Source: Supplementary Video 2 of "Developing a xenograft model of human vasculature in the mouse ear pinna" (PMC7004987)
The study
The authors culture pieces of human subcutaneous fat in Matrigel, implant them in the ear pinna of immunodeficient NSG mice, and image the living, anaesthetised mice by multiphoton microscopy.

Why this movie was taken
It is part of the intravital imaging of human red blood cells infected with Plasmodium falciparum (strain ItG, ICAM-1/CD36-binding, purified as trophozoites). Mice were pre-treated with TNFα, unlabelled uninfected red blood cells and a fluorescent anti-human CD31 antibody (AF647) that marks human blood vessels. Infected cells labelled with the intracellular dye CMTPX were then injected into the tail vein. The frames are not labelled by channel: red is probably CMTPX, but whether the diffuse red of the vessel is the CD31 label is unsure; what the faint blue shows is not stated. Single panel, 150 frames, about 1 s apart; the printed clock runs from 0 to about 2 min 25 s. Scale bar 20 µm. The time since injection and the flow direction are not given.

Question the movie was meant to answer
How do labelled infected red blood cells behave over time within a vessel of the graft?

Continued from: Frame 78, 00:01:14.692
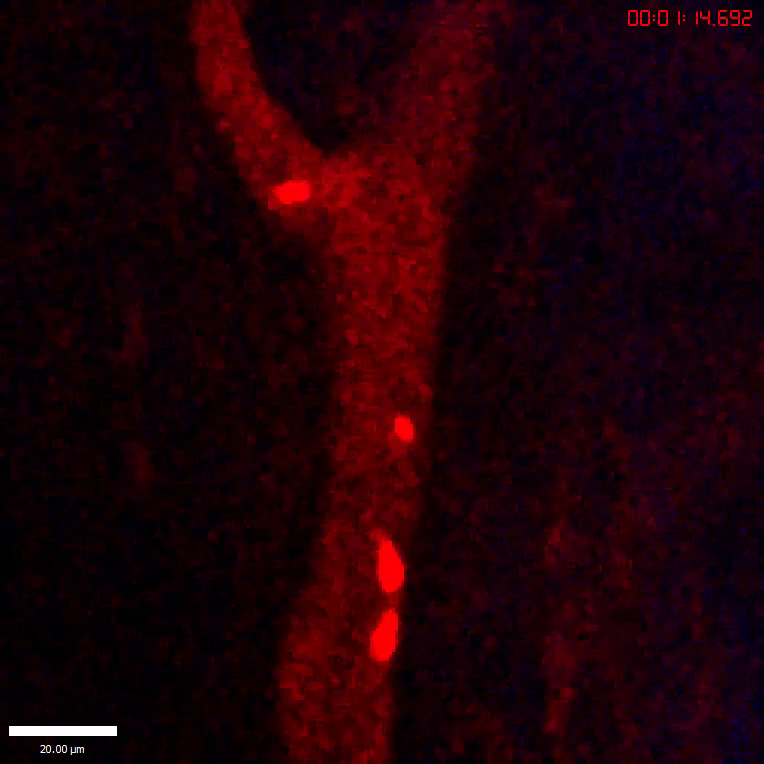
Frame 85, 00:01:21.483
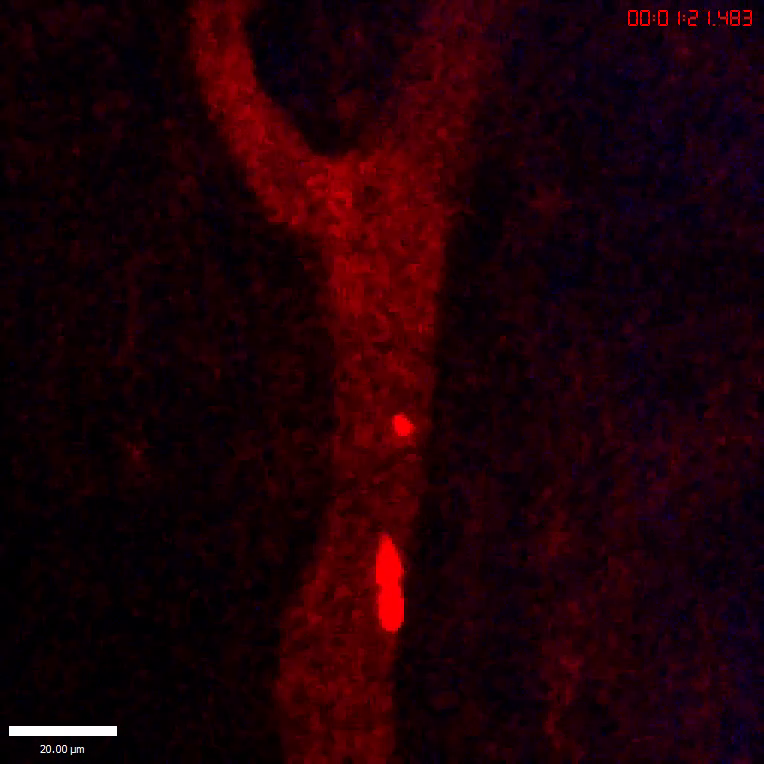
The larger attached body has reversed and drawn back against its neighbour, so slipping under steady flow no longer explains all its motion. It crept about 1 µm farther from the junction until 1:17.6, moved back about 7 µm over the next three seconds, then stopped. The third body and the smaller cell each kept their places to within about 1 µm, ruling out tissue drift; the smaller has now held for about 42 seconds.

A stretched tether, perhaps linking it to its neighbour or the wall, could have recoiled when shear fell, but no tether is visible. Brief flow reversal is equally possible: the cell at the narrower branch's mouth was gone within one second, and no labelled traffic showed flow during the return. At about 2 µm/s it was faster than leukocytes usually crawl.

My use of the slips as evidence for flow away from the junction now looks weaker. The two bodies appear to touch, forming an 18 µm cluster; whether they adhere to each other is unknown.

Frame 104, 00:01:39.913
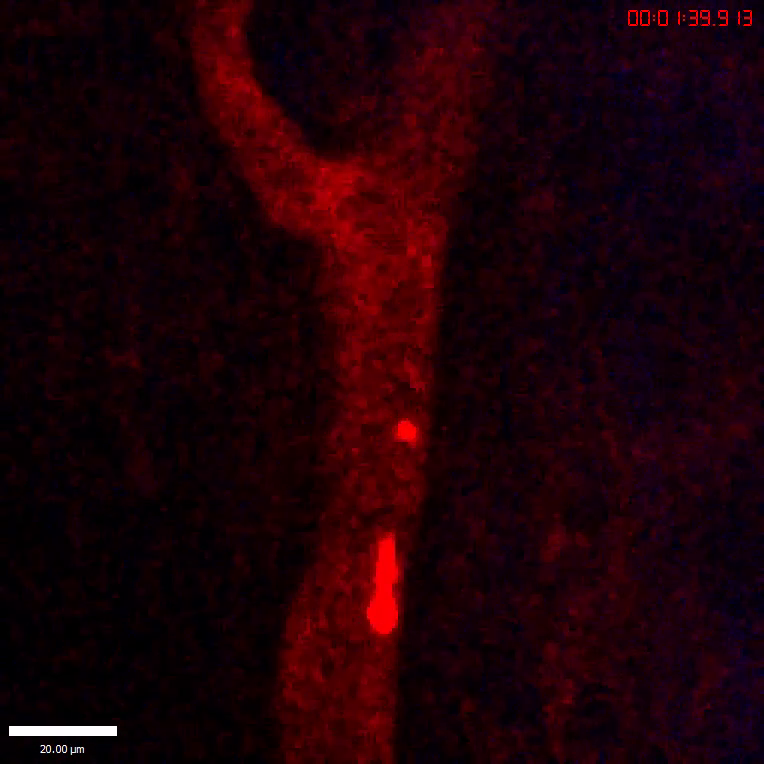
The attached cells stay on the wall, and the two-body cluster behaves as a deformable unit anchored at its end nearest the junction. That end stays within about 1 µm of its place. The far end draws in, shortening the cluster from about 18 to 16 µm by 1:31, holds until about 1:38, then moves out again by roughly 2 µm within two seconds. At 1:38.0, just before this, the wider branch brightened along its whole length for one second, probably labelled material passing slightly out of focus. Returning traffic could have brought a rise in shear. The junction-side part is now slim and the far part bulbous, as if load were pulling on a tethered body. A drop and return of shear would fit, with flow away from the junction, but a red cell turning or a dye-carrying leukocyte changing shape could look similar.

Staying together for over 18 seconds makes adhesion between the two bodies more plausible, though separate wall bonds could hold both. The smaller cell has now held for about 60 seconds, with only about 1-1.5 µm of drift, consistent with firm binding. No compact bright cell is seen passing through the trunk.

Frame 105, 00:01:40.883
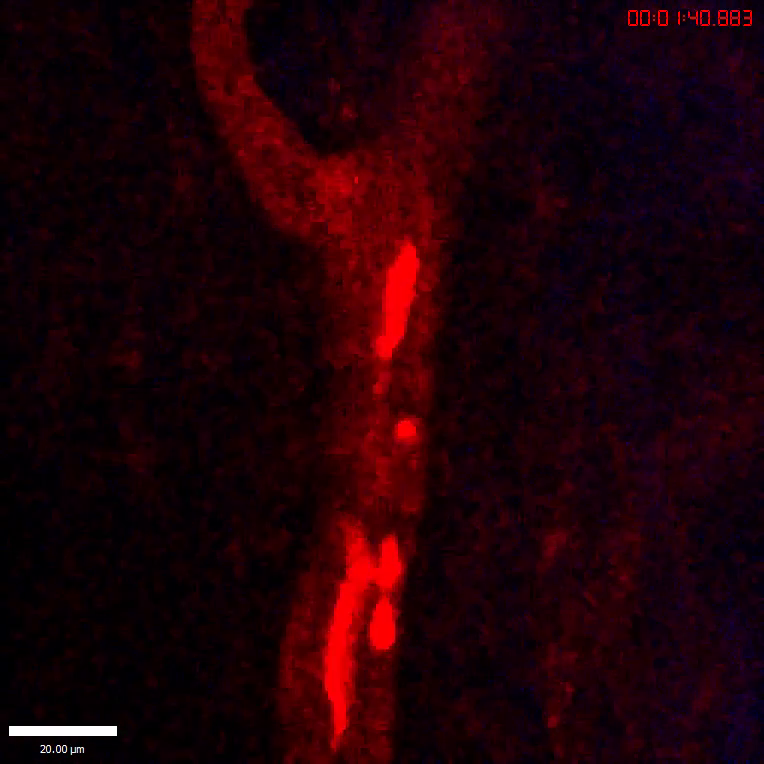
The two-body cluster is being pulled apart as labelled traffic returns to the trunk. The body nearer the junction keeps its place, while the larger one shifts about 3 µm away from the junction, opening a narrow gap and tapering back toward its neighbour. My reading of them as one deformable unit now looks weaker: separate wall bonds, or a weak link that has just failed, fit better, although a thin connection could be unresolved.

Two labelled streaks appear within the same second, one about 22 µm long below the junction and one about 42 µm long curving past the cluster. Both are too long for single infected cells at rest, so they are probably motion-smeared cells or trains. The second seems to touch the junction-side body, so a push or drag is possible, as is a rise in shear; its apparent contact may be overlap. The timing supports flow away from the junction. The smaller cell has held for about 61 seconds, suggesting stronger adhesion.

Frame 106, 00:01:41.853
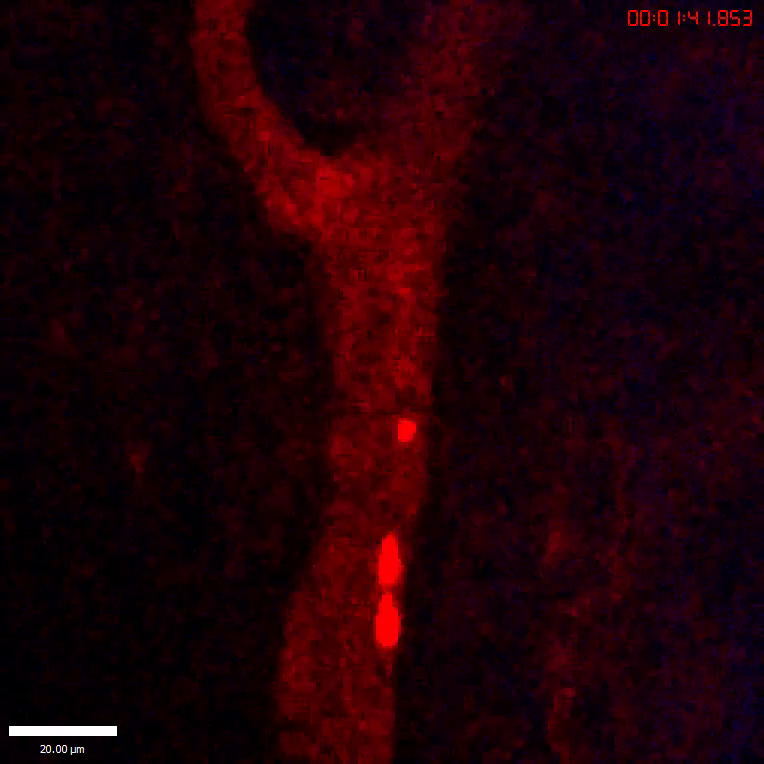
The trunk clears its labelled traffic within one second and leaves three attached cells behind, so the streaks were cells in transit. To leave the field by either route, the streak below the junction needed at least about 65 µm/s, unless it left the focal plane. That fits motion smear, but still not a proven flow direction.

The junction-side body stays in place and loses its contact with the passing streak, so that contact was probably overlap or brief touching. The larger body eases back less than 1 µm and swings closer to the wall, consistent with drag relaxing on a tether. A gap of about 1 µm persists, so "being pulled apart" was too strong: the separation has not grown. Independent wall bonds, perhaps PfEMP1 on ICAM-1 or CD36, explain this without needing cell-to-cell adhesion. The smaller cell has held for about 62 seconds.

The trunk's diffuse signal, patchy during the passage, is even again. That hints that it lies in plasma displaced by cells, though focus could change it too.

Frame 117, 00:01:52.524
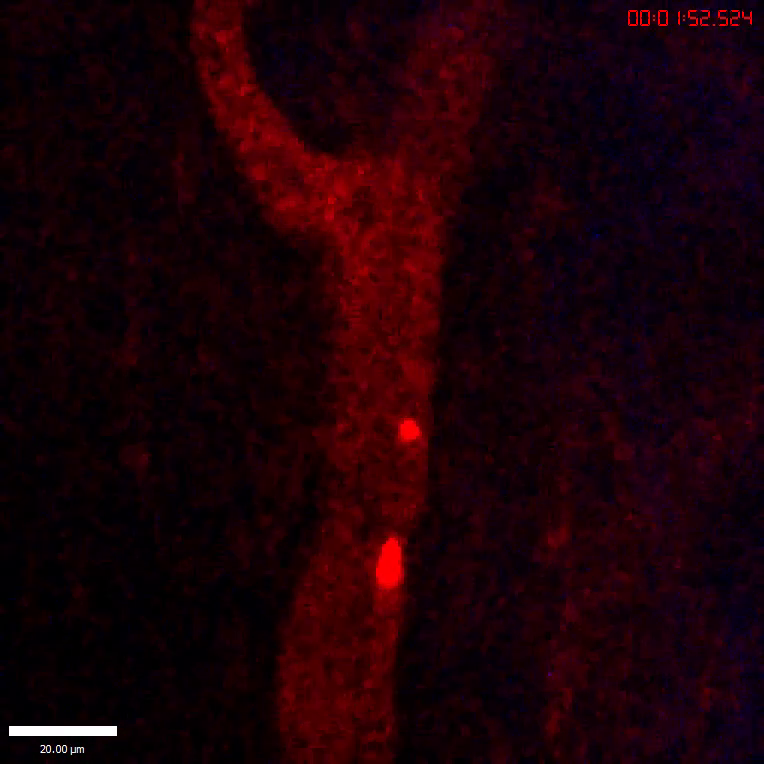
The larger attached body has probably let go after about 65 seconds, while its neighbour and the smaller cell remain bound. It had drawn back about 2 µm by 1:43.8, closing the gap, and stayed against its neighbour until at least 1:50.6. Within the next second it was gone from the field, needing about 30 µm/s to leave at the end away from the junction, much closer to the speed of passing cells than to its own slips. Loss of focus is unlikely with the other two still sharp. Release after repeated slipping suggests weak, reversible bonds, perhaps PfEMP1 with ICAM-1 or CD36, but a departing leukocyte remains possible. Any link to its neighbour also failed.

A labelled body about 7-9 µm across, probably one infected cell, moved from the narrower branch into the trunk at about 36 µm/s. It then slowed to about 17 µm/s along the wall opposite the attached cells, and was gone by 1:48.6. Near-wall flow is slower, and brief wall contact could add drag, so cells may also be slowed without being caught. Leaving the field in that last second needed about 70 µm/s, unless it left focus. Its three positions show flow from this branch into and along the trunk, as in a venule. It did not dislodge the larger body, which held for at least two more seconds. The smaller cell has now held for about 72 seconds.

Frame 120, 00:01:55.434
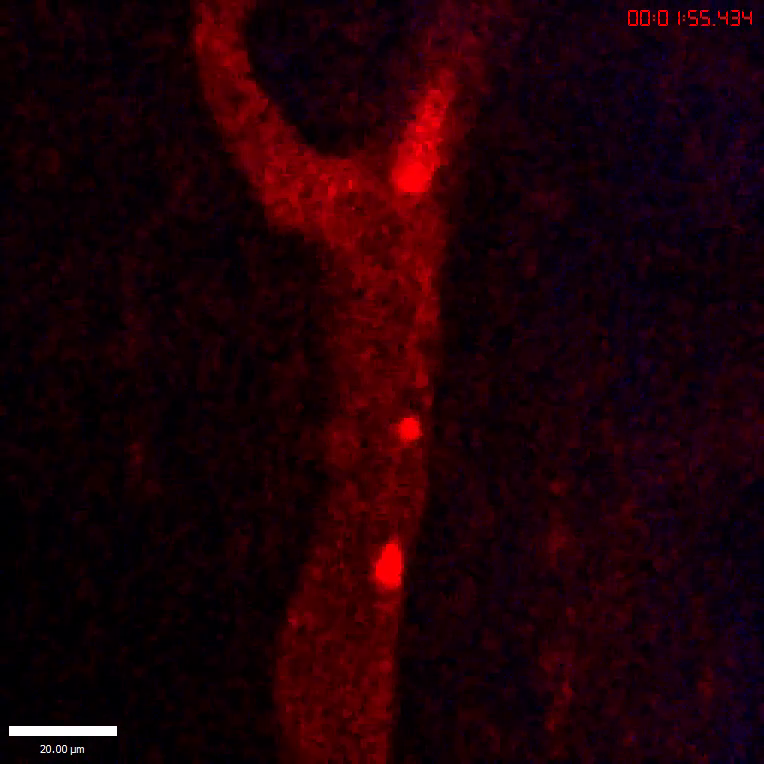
The junction is again carrying labelled cells, while the two remaining attached cells hold on the trunk wall. The larger body has not reappeared, which supports true release rather than a focus lapse. The smaller cell has now held for about 75 seconds and the junction-side body for about 44, each within about 1 µm, so passing traffic still meets firm adhesion here.

A compact body about 9 by 6 µm, probably one infected cell, appeared in the narrower branch at 1:54.5 and was gone a second later. By then the wider branch held its first clear labelled body, a streak about 18-22 µm long, brightest at the junction and fading up the branch. It is probably a separate cell or train entering from that branch. The wider branch has brightened several times before with no cell seen just earlier in the narrower one, so it seems to receive labelled cells of its own, and both branches would then feed the trunk, as in a venule. The first cell could instead have crossed the roughly 45 µm between them at about the speed seen before, which would mean flow into the wider branch; one sighting cannot exclude that.

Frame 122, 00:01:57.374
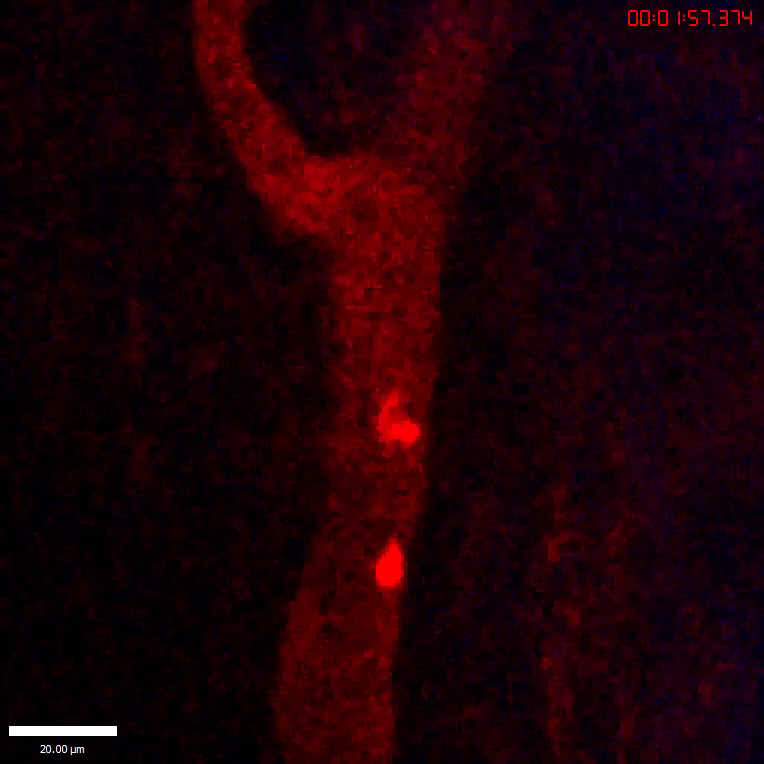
The smaller attached cell has just met new labelled material, which could be another infected cell stopping against it or only one in passing. At 1:56.4 it stood alone, and a second later a dimmer, hooked body lies on its luminal and junction sides, making a patch about 8 by 10 µm. A stiff infected red cell folding or turning around a bound neighbour could give this curve, as could motion smear. One sighting cannot separate brief contact from capture. The smaller cell itself stays within about 1 µm of its place, now for about 77 seconds, and the junction-side body has held for about 46.

The bright streak in the wider branch did not persist. At 1:56.4 only a fainter patch remained, shifted toward the trunk end of that branch, and now it too is gone. That shift favours flow from the wider branch into the trunk rather than up it. The newcomer could be part of this material: reaching the smaller cell from the patch needs about 40 µm/s, close to speeds seen before. A different cell arriving unseen within the second is also possible.

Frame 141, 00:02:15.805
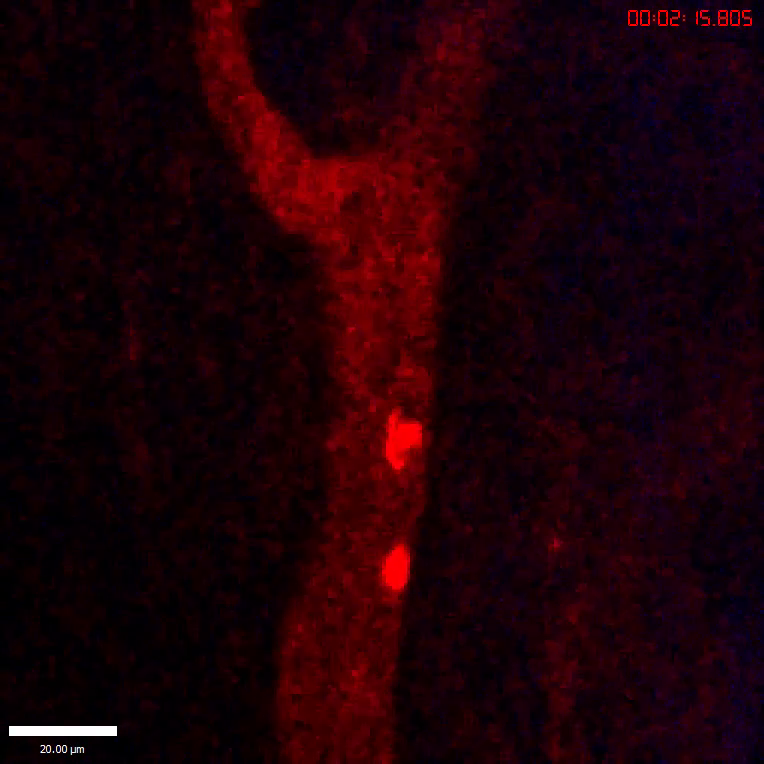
The material that met the smaller attached cell was captured rather than passing: it has stayed beside it for about 18 seconds, probably as one infected cell held by its neighbour, the wall or both. It first lay on the smaller cell's junction and luminal sides, then worked past it. Its far end moved about 2 µm away from the junction in the first second and 3-4 µm by 2:06, and the tail left toward the junction shortened by 2-3 µm by 2:13. The lobe against the wall, probably the original cell, stayed within about 1 µm, so this was not tissue drift. A tethered cell sliding or turning around a bound one under flow would fit and supports flow away from the junction, but a dye-carrying leukocyte changing shape remains possible.

The smaller cell has now held for about 95 seconds and the junction-side body for about 64, the latter only tilting roughly 1 µm toward the wall. Blood still delivers cells meanwhile: a compact labelled body, about 8 by 5 µm, appeared at the narrower branch's mouth at 2:05.1 and was gone a second later, and the wider branch brightened faintly at about 2:07. None of this dislodged the held cells, so their bonds resisted flow that was still carrying traffic.

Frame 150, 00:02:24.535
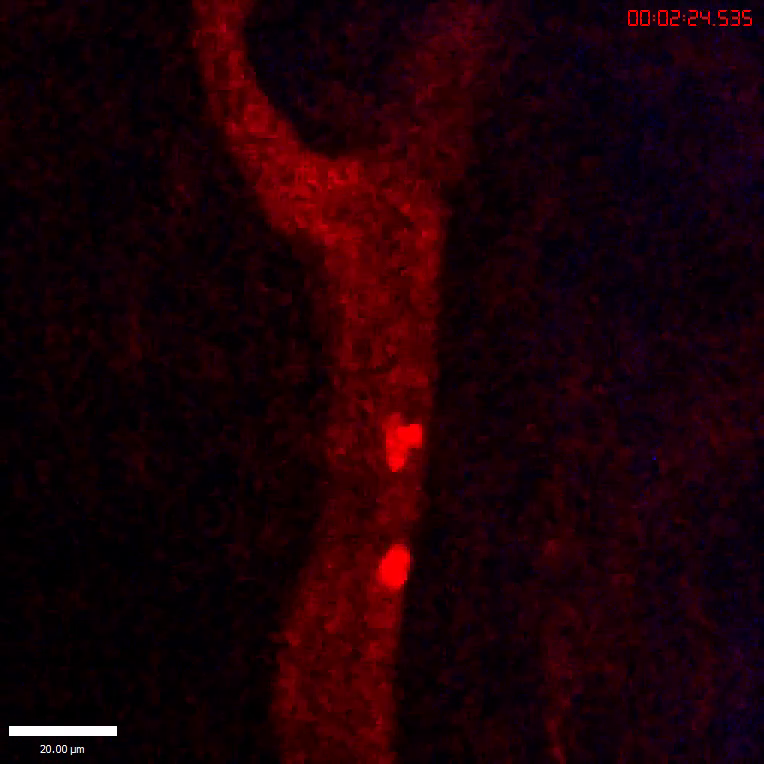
The attached cells end the movie still bound, with no visible capture, slip or release over these nine seconds. The smaller cell has held for about 104 seconds and the junction-side body for about 73, each within about 1 µm. The junction-side body only tilts slightly, as a tethered cell might. The captured neighbour also stays against the smaller cell, a dark notch still between them, so its turning has largely stopped, perhaps because it has gained more wall or cell contacts. Leukocytes usually crawl several micrometres per minute, so such stillness argues against crawling, though not against arrested leukocytes.

No bright cell is seen passing in these last seconds, so the force these bonds resist now cannot be judged. Over the whole movie, labelled cells, probably infected, passed freely, slipped and detached, or stayed bound in one vessel. That fits adhesion of varying strength, plausibly PfEMP1 on ICAM-1 or CD36, but neither the receptor nor the human origin of this wall is shown.

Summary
Blood-borne labelled cells, probably *P. falciparum*-infected red cells, pass through a branched graft vessel, and some bind its wall. The first clear one (28 s) was gone a second later. A smaller cell stopped between 39.8 and 40.7 s and held to the end, about 104 s. A larger body stopped nearby at about 45 s and slipped about 3 µm between 55.3 and 56.3 s, as another cell passed it. It drew back about 7 µm after 1:17.6 and was probably released between 1:50.6 and 1:51.6. A third attached at about 1:11 and held. A fourth met the smaller cell at 1:57, turned around it and stayed. Others passed within about a second (34.9 s, 51.4 s, 55.3 s, 1:08.9, 1:40.9, 2:05.1), so stalled blood is unlikely. The held cells are much narrower than the 18 µm trunk, so adhesion explains arrest better than wedging. PfEMP1 binding TNFα-raised ICAM-1, or CD36, is plausible but unseen; in engineered human brain microvessels, ICAM-1 blockade abolished the TNFα-induced rise in binding of an ItG line (PMC6538777). A cell followed over three images (1:45.7-1:47.7) shows flow from the narrower branch along the trunk. Repeated brief brightening of the wider branch suggests that it feeds the trunk too, as in a venule.

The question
Partly answered. Labelled cells behave in three ways within one vessel: free passage (28-29 s, 1:08.9-1:09.8, 1:40.9-1:41.9), intermittent slipping followed by release (46 s to 1:51.6), and lasting arrest (from 40.7 s, 1:11.8 and 1:57.4 to the end). Frames 50.4 s, 1:09.8, 1:41.9 and 2:24.5 show the held cells accumulating and changing. The movie does not prove that every labelled body is infected, that this wall is human, or which receptor holds them. One-second sampling misses fast cells and cannot separate rolling from sliding. There are no uninfected labelled cells or blocking antibodies for comparison.

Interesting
First, all lasting captures occur on one side of the trunk, and the third cell sits near where the larger body first stopped. This could mark a receptor-rich or low-shear patch of endothelium. Confidence is moderate to low, with so few cells; map ICAM-1, CD36 and local flow, then look for repeated capture.

Second, the fourth cell attached beside a bound one and turned around it. An attached cell may help to catch others by slowing flow or by direct cell contact. Confidence is low; compare capture next to bound cells with bare wall, using strains that differ in cell-to-cell binding.

Third, the larger body yielded in both directions. It slipped downstream just as a cell passed at 55.3 s and stretched when labelled traffic returned near 1:38-1:41, yet other passers moved nothing, and it drew back about 7 µm at roughly 2 µm/s while its neighbours stayed. Pulses of shear with tether recoil, brief flow reversal or a dye-carrying leukocyte could explain this. Confidence in the movements is high, in their cause low. Faster imaging with plasma tracer beads, a membrane label for tethers, and parasite DNA and leukocyte markers would separate these.

